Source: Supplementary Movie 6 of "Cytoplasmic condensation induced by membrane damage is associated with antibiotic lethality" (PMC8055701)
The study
The authors use single-cell imaging and bulk culture assays to ask how bactericidal antibiotics (aminoglycosides, fluoroquinolones and β-lactams) affect Escherichia coli cells after the drugs reach their primary targets.

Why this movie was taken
It belongs to the tests of antioxidants. Wild-type E. coli MG1655 were pretreated with 10 mM glutathione, an antioxidant and scavenger of reactive metabolic by-products, and treated with the aminoglycoside kanamycin at 10x the baseline minimum inhibitory concentration (working MIC 5 µg/mL, so 50 µg/mL). Cells are in LB medium inside a microfluidic chip. Single panel, greyscale phase contrast, no fluorescent marker. The printed clock is hours:minutes:seconds and runs from 00:00:00 to 04:46:00; 144 frames, so about 2 min per frame if evenly spaced. Whether clock zero is exactly the moment of drug addition is not stated. Scale bar 10 µm. No untreated or kanamycin-only cells are shown alongside.

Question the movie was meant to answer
How do the growth, shape and appearance of individual cells change, if at all, over about 5 h of kanamycin treatment after glutathione pretreatment?

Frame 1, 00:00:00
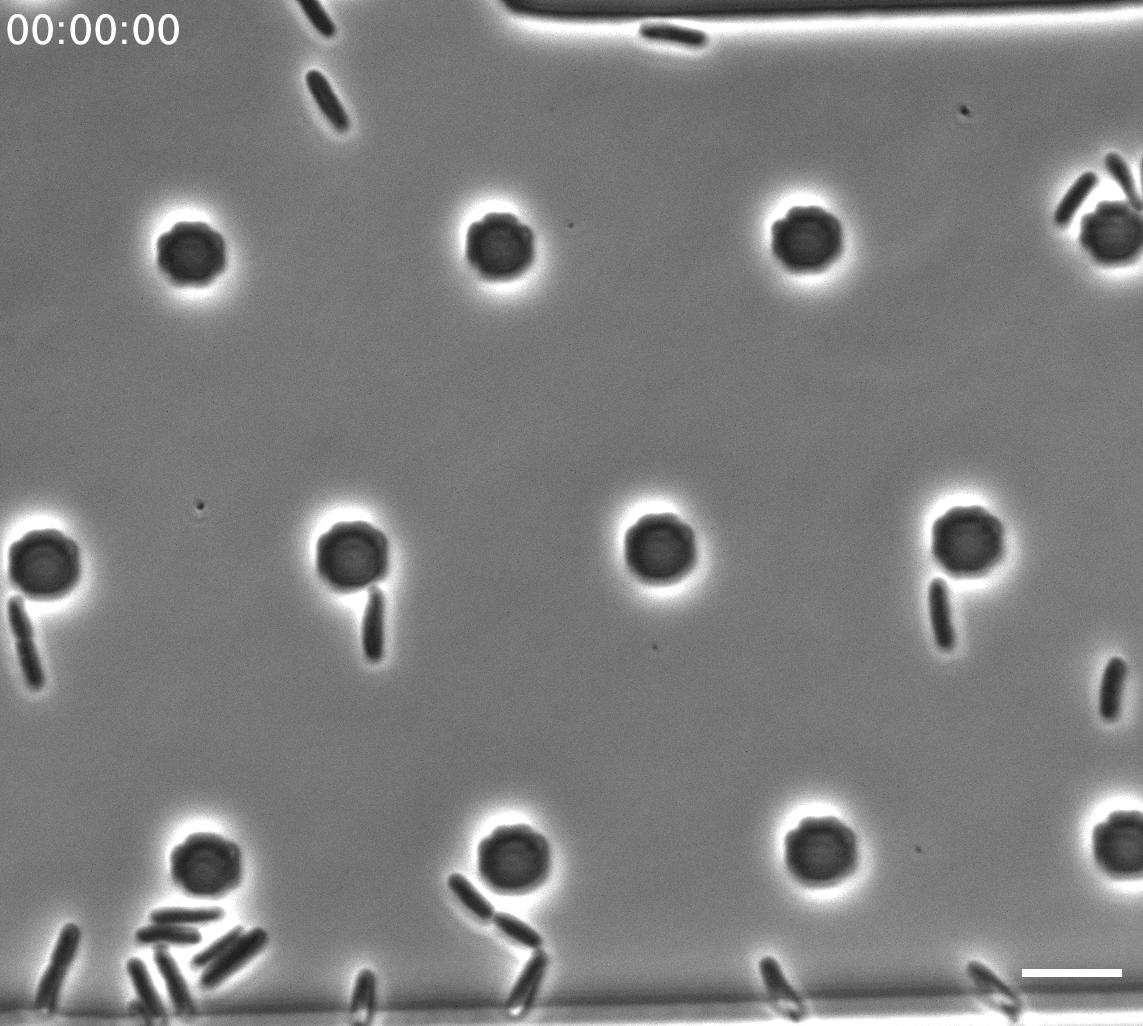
These are wild-type *E. coli* in rich LB, held in a shallow chip chamber whose round posts are probably roof supports. Each rod is a peptidoglycan-walled, turgor-pressurised cell that normally elongates at near-constant width and divides at its middle, roughly every 20 to 30 minutes in warm LB. Its dense, ribosome-packed cytoplasm retards light, so phase contrast reads mass density: intact cells look dark, and cells that lose cytoplasmic material turn pale.

Kanamycin binds the 30S ribosomal subunit and causes mistranslation. In most other work its uptake depends on the proton motive force, and misfolded proteins are thought to damage the membrane and speed further entry, although one study finds that aminoglycosides can enter without a membrane voltage and then only stop growth (PMC7406350). Whether reactive metabolic by-products add to the damage is debated; glutathione should buffer them, so the movie asks which cellular changes still occur when it is present.

At clock zero the cells look intact and recently growing. They are uniformly dark, smooth rods, mostly about 5 to 7 µm long, typical of fast growth in LB. One below the leftmost post is about 9 µm long and pinched at mid-length, and three near a lower post lie end to end, suggesting recent division. I see no clear shrinkage, blebbing or lysis; the pale ends at the lower wall are probably edge optics. One frame cannot show whether growth continues or kanamycin has entered.

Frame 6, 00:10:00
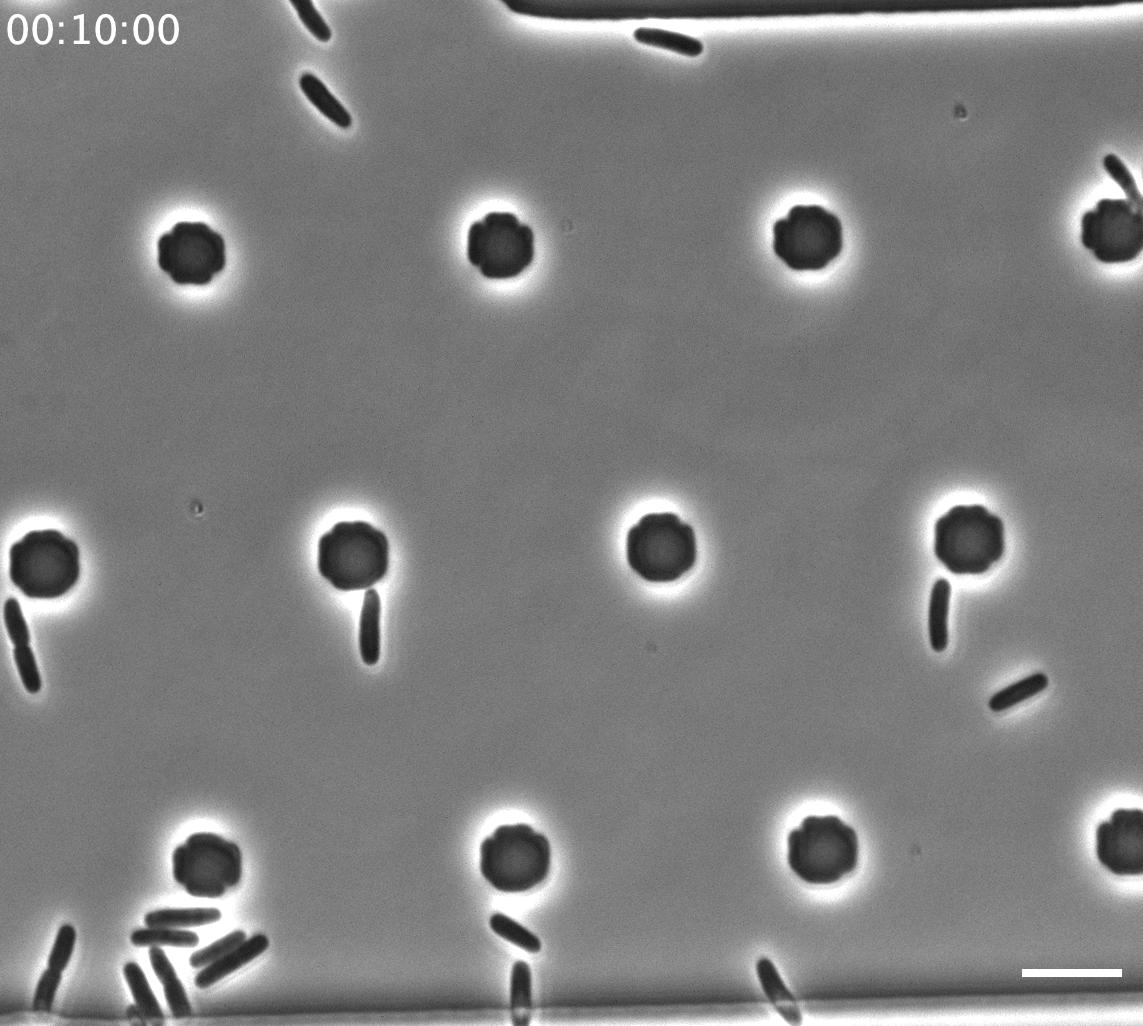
The cells are elongating, but slowly: most rods that can be followed gain about 4 to 7% between 2 and 10 minutes, a doubling time of roughly 90 to 130 minutes. At a normal LB rate a 7 µm rod would gain about 1.5 µm in that time; the rods by the top edge, below the leftmost post and below the rightmost middle-row post gain only a few tenths of a micrometre. Kanamycin corrupting translation could slow them, but so could loading, cooling or the glutathione itself. In the companion movie with kanamycin alone, several cells lengthened by about 13 to 19% in their first 8 minutes, so a slow start is not the usual first sign of the drug.

Division may still be advancing: the rod at the far left of the lower wall now shows a mid-length pinch. Septum building can finish with FtsZ and wall enzymes already made, so it need not stop with growth. Focus also shifted, sharpening outlines, so the pinch and the darker cytoplasm are weak evidence.

The envelopes look intact, without shrinkage or lysis. Several unanchored cells swing or leave, including one from the end-to-end group, which was therefore already separate; flow or residual motility could move them.

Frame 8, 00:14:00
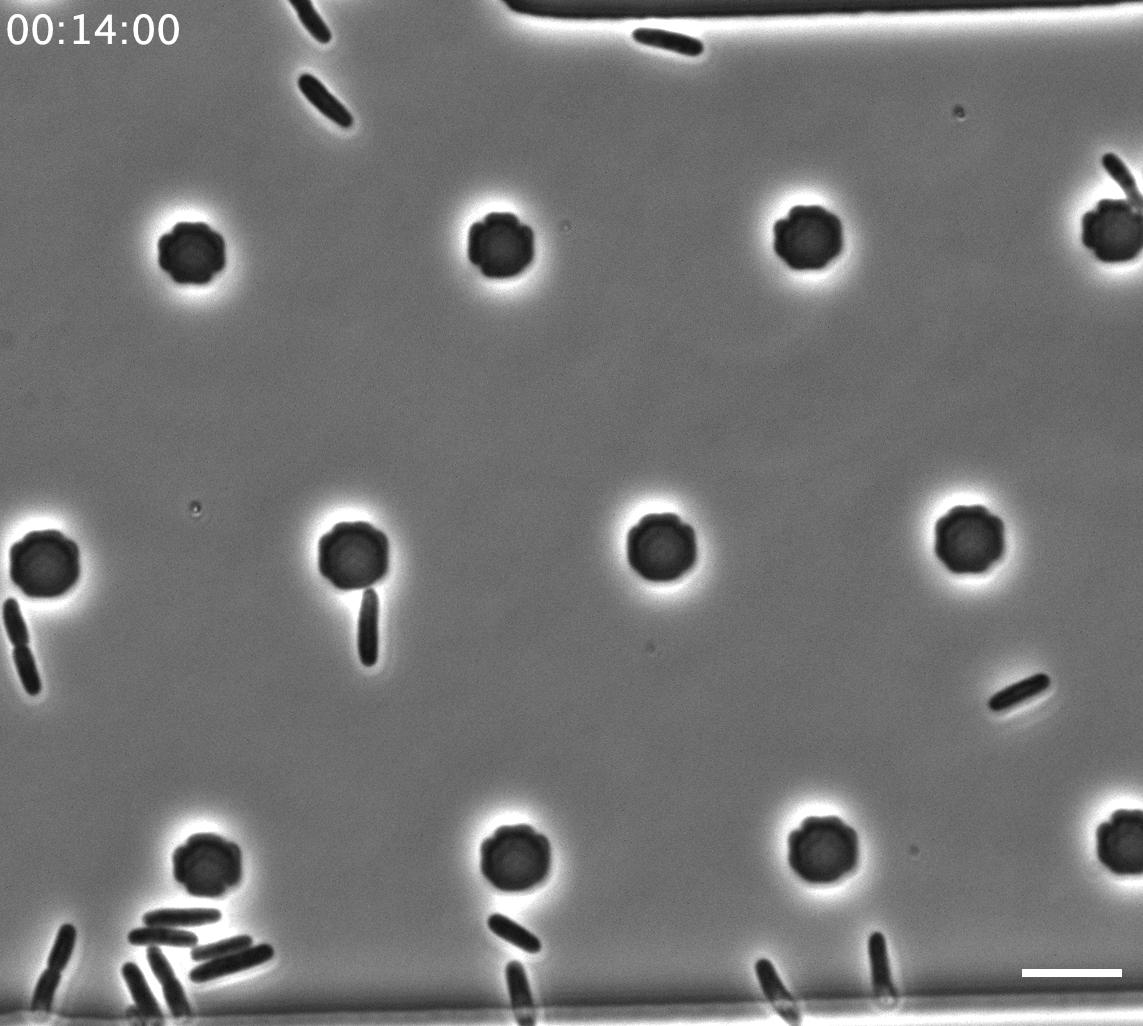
The cells keep elongating at the same slow pace, so wall synthesis and biomass production continue without yet speeding up. The isolated rod on the right, the rod against the upper wall, the rod near the top edge and the one below the leftmost post each lengthen by about 2 to 3% in 4 minutes. Each gain is under two pixels, but all share a direction and continue the earlier trend, implying doubling times near 100 to 140 minutes. Kanamycin may still be accumulating, leaving many ribosomes working, or the cells may be recovering from loading. Glutathione's contribution cannot be separated here.

The waist of the rod below the leftmost post looks slightly deeper, consistent with continuing septation, though its halves remain together. The cells stay uniformly dark and smooth, with no visible loss of cytoplasm.

By 12 minutes one rod has left its post and a similar one has appeared at the lower wall, probably the same cell carried by flow.

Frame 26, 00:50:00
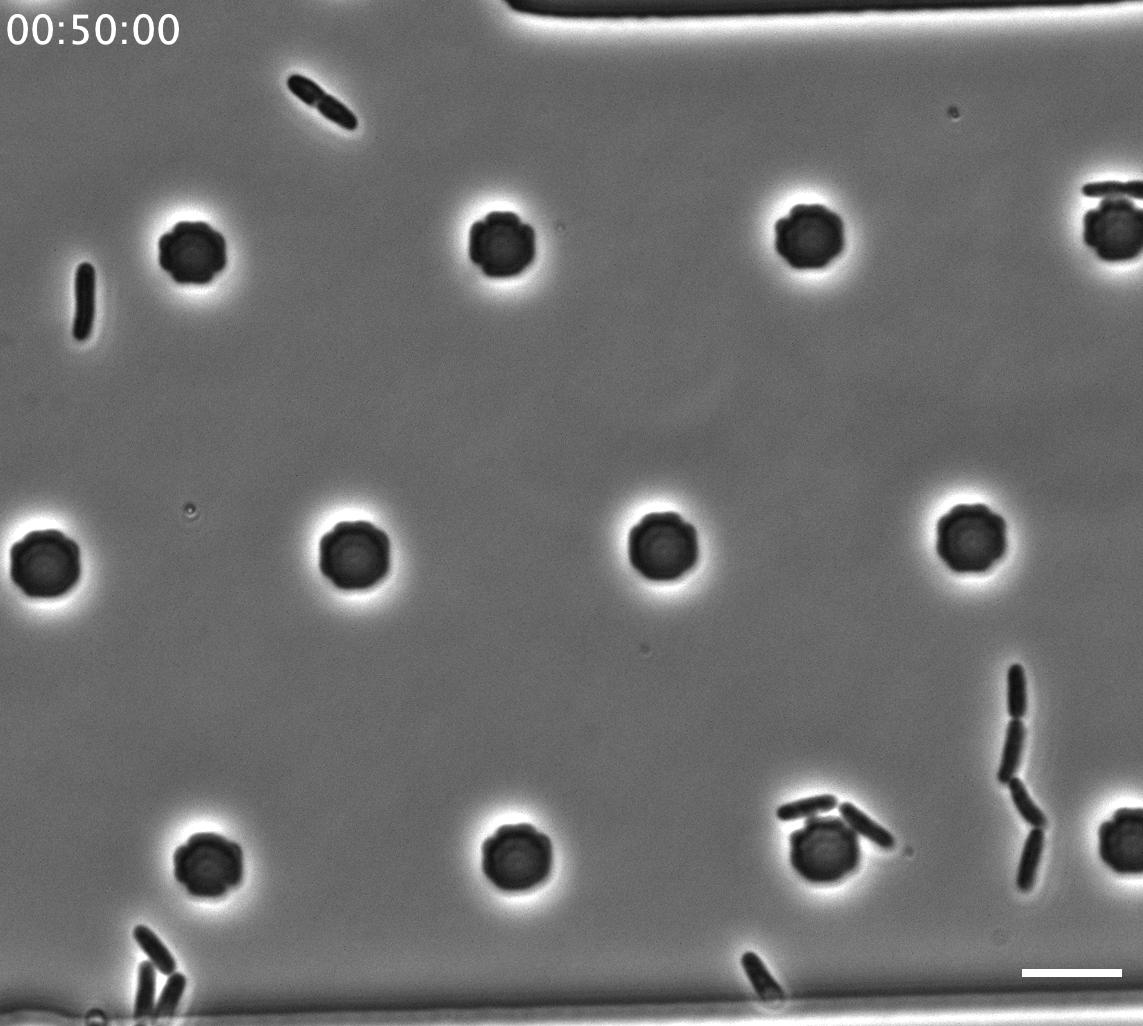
The cells that stay in view now grow and divide, so translation, wall synthesis and the division machinery work well enough for a full division cycle. Growth picks up within this interval: the rod on the upper wall shortens its doubling time from about 65 minutes to 45 before it leaves. Near the right side, a two-cell chain of about 17 µm at 32 minutes reaches about 23 µm by 50, a doubling time near 40 minutes. The lower cell divides by about 38 minutes and the upper by about 44, and the four daughters then bend at their junctions. A rod left of the upper post lengthens at a similar rate, while the rod near the top edge gains only about 19% in 36 minutes yet pinches deeply, so growth is uneven.

The first quarter-hour therefore looks more like a passing lag than lasting kanamycin inhibition. The drug may have entered little so far, or glutathione may be limiting its uptake or effect; this movie cannot say which.

Most founders are swept away rather than killed: the cluster under the lower-left post, the hanging rods and the pinched rod below the leftmost post have all gone by 28 minutes, still dark and intact. Newcomers replace them. The chain is one case, since it appears at 30 minutes at twice the length of the lone rod there at 28.

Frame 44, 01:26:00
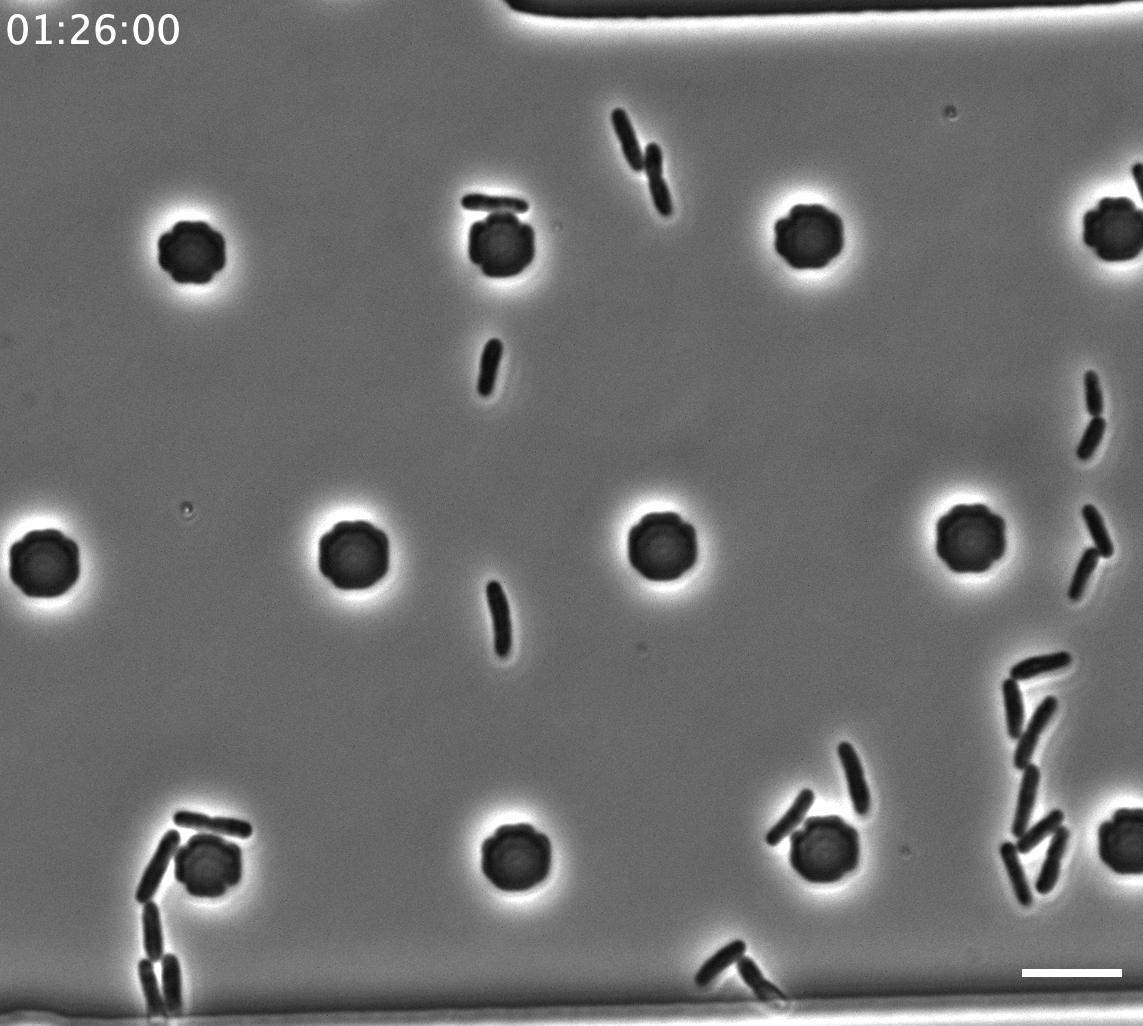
The growing cells have sped up and completed a second round of division, so any drug effect on them is not building up yet. In the chain on the right, the topmost cell lengthens from about 5.3 µm to 9 µm between 50 and 74 minutes, a doubling time near 30 minutes, and splits about half an hour after its own birth. The cell that arrives near the top edge by 54 minutes goes from about 6.3 to 9.9 µm in 18 minutes, doubling in about 28, and also divides. Daughters hinge and slide past one another, as sister poles do when elongation pushes them.

The pinched rod near the top edge is different: it gains no measurable length and stays joined from 50 to 68 minutes, then leaves. It may be drug-arrested or independently damaged.

Divisions that complete at normal size argue against widespread translation failure. Glutathione may be protecting ribosomes or membranes, but reduced kanamycin uptake or late drug arrival remain possible. Acidification of the LB by unbuffered glutathione fits less well, because at pH 6 aminoglycosides still disrupted ribosomes and were bacteriostatic in other work (PMC7406350).

Seven chain cells rather than eight remain because one daughter is carried off at about 01:14, and a pair that lands on the lower-left post at 01:12 starts another group.

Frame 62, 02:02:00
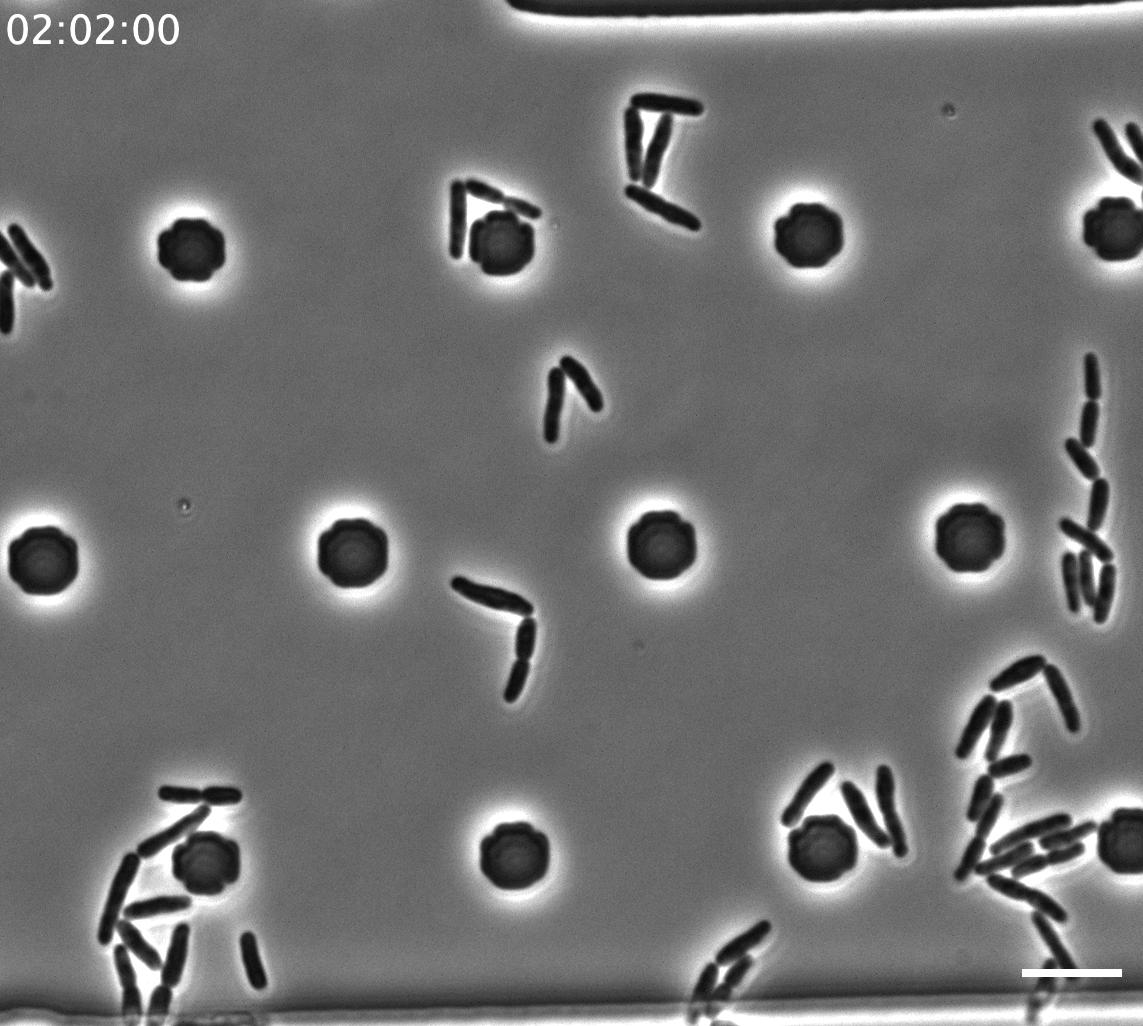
The cells sustain fast, balanced growth through another cycle, so two hours in there is still no sign of accumulating translational damage. Four separate groups that can be followed (the mid-chamber rod, the rod below the upper post, the rod on that post and the pair near the top edge) each increase total length about 2.2- to 2.4-fold in 36 minutes, a doubling time near 30 minutes and no slower than before. The rod beside a lower post goes from about 6 to nearly 11 µm before splitting by 01:56; one daughter then leaves, so local counts underestimate proliferation.

Septation keeps pace with elongation: I see no filaments, and daughters begin at about 4 µm, with only modest timing differences between sisters. As chains lengthen, they buckle and daughters stack side by side.

Cytoplasm stays dark and walls smooth. Slowly building kanamycin injury now looks less likely, favouring little active drug inside, whether through glutathione's antioxidant action, reduced uptake or incomplete delivery; the movie cannot separate these.

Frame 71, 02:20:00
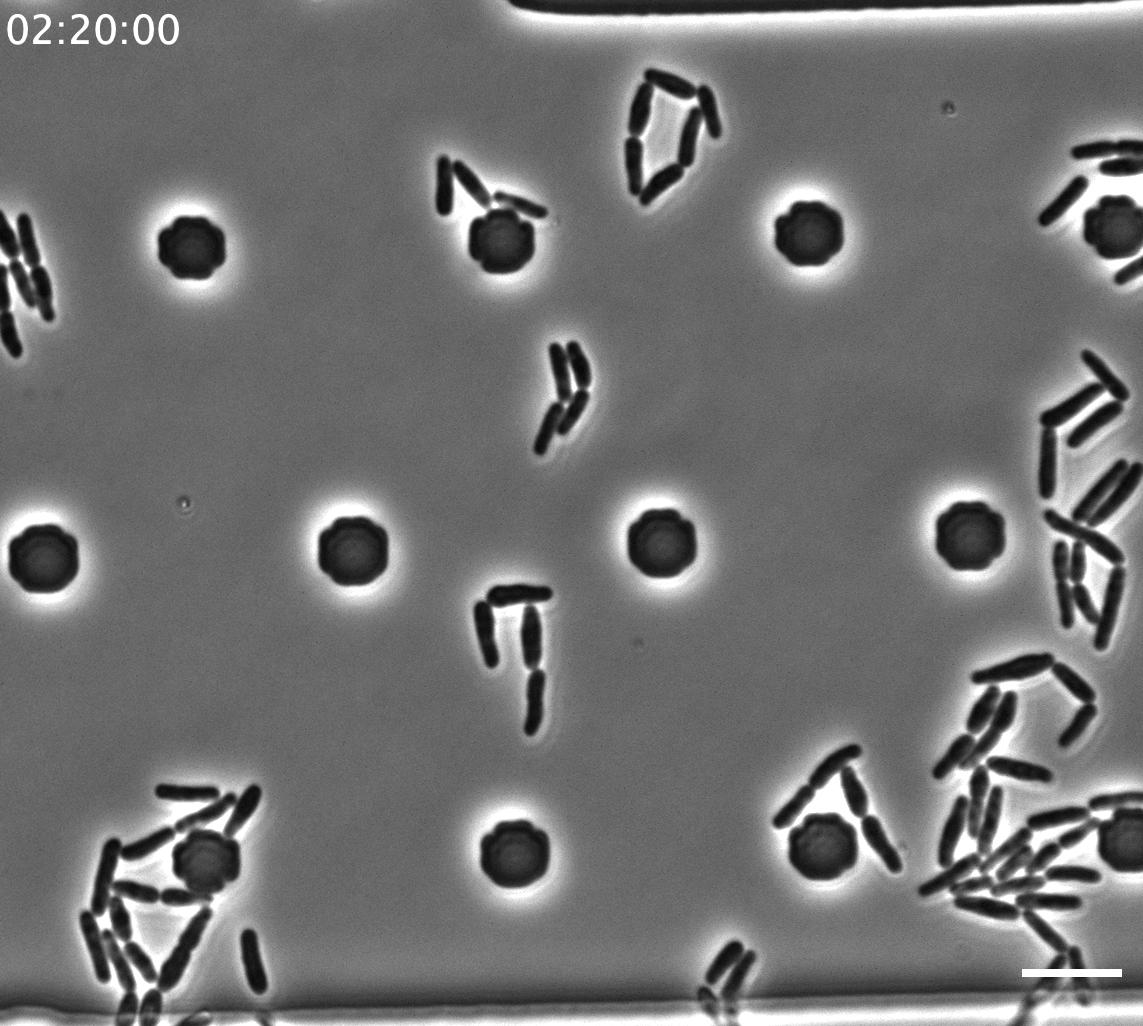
The population keeps growing at nearly its earlier pace, with no sign of a kanamycin-induced slowdown yet. The mid-chamber groups and the three cells that stay near the top edge each gain roughly 40 to 50% in total length in 18 minutes, a doubling time of about 30 to 37 minutes, which measurement error cannot separate from the previous value. Those three top cells become six, and the mid-chamber pair becomes four, so septation still follows elongation and translation must be supplying both.

Growth is not uniform: the isolated rod near the lower-left colony, which had drifted in by 02:02, lengthens from about 5.8 to 6.5 µm by 02:10 and then gains only about 2% more by 02:20 while its neighbours divide. Its growth has almost stopped, so it may be damaged, stressed or drug-affected; one cell cannot identify a drug effect.

Several daughters taper toward their newest poles, which is probably ongoing pole shaping, and I see no clear bulging or loss of cytoplasm. Flow still redistributes cells: one leaves the lower post just as a similar, constricted one joins the right-hand cluster.

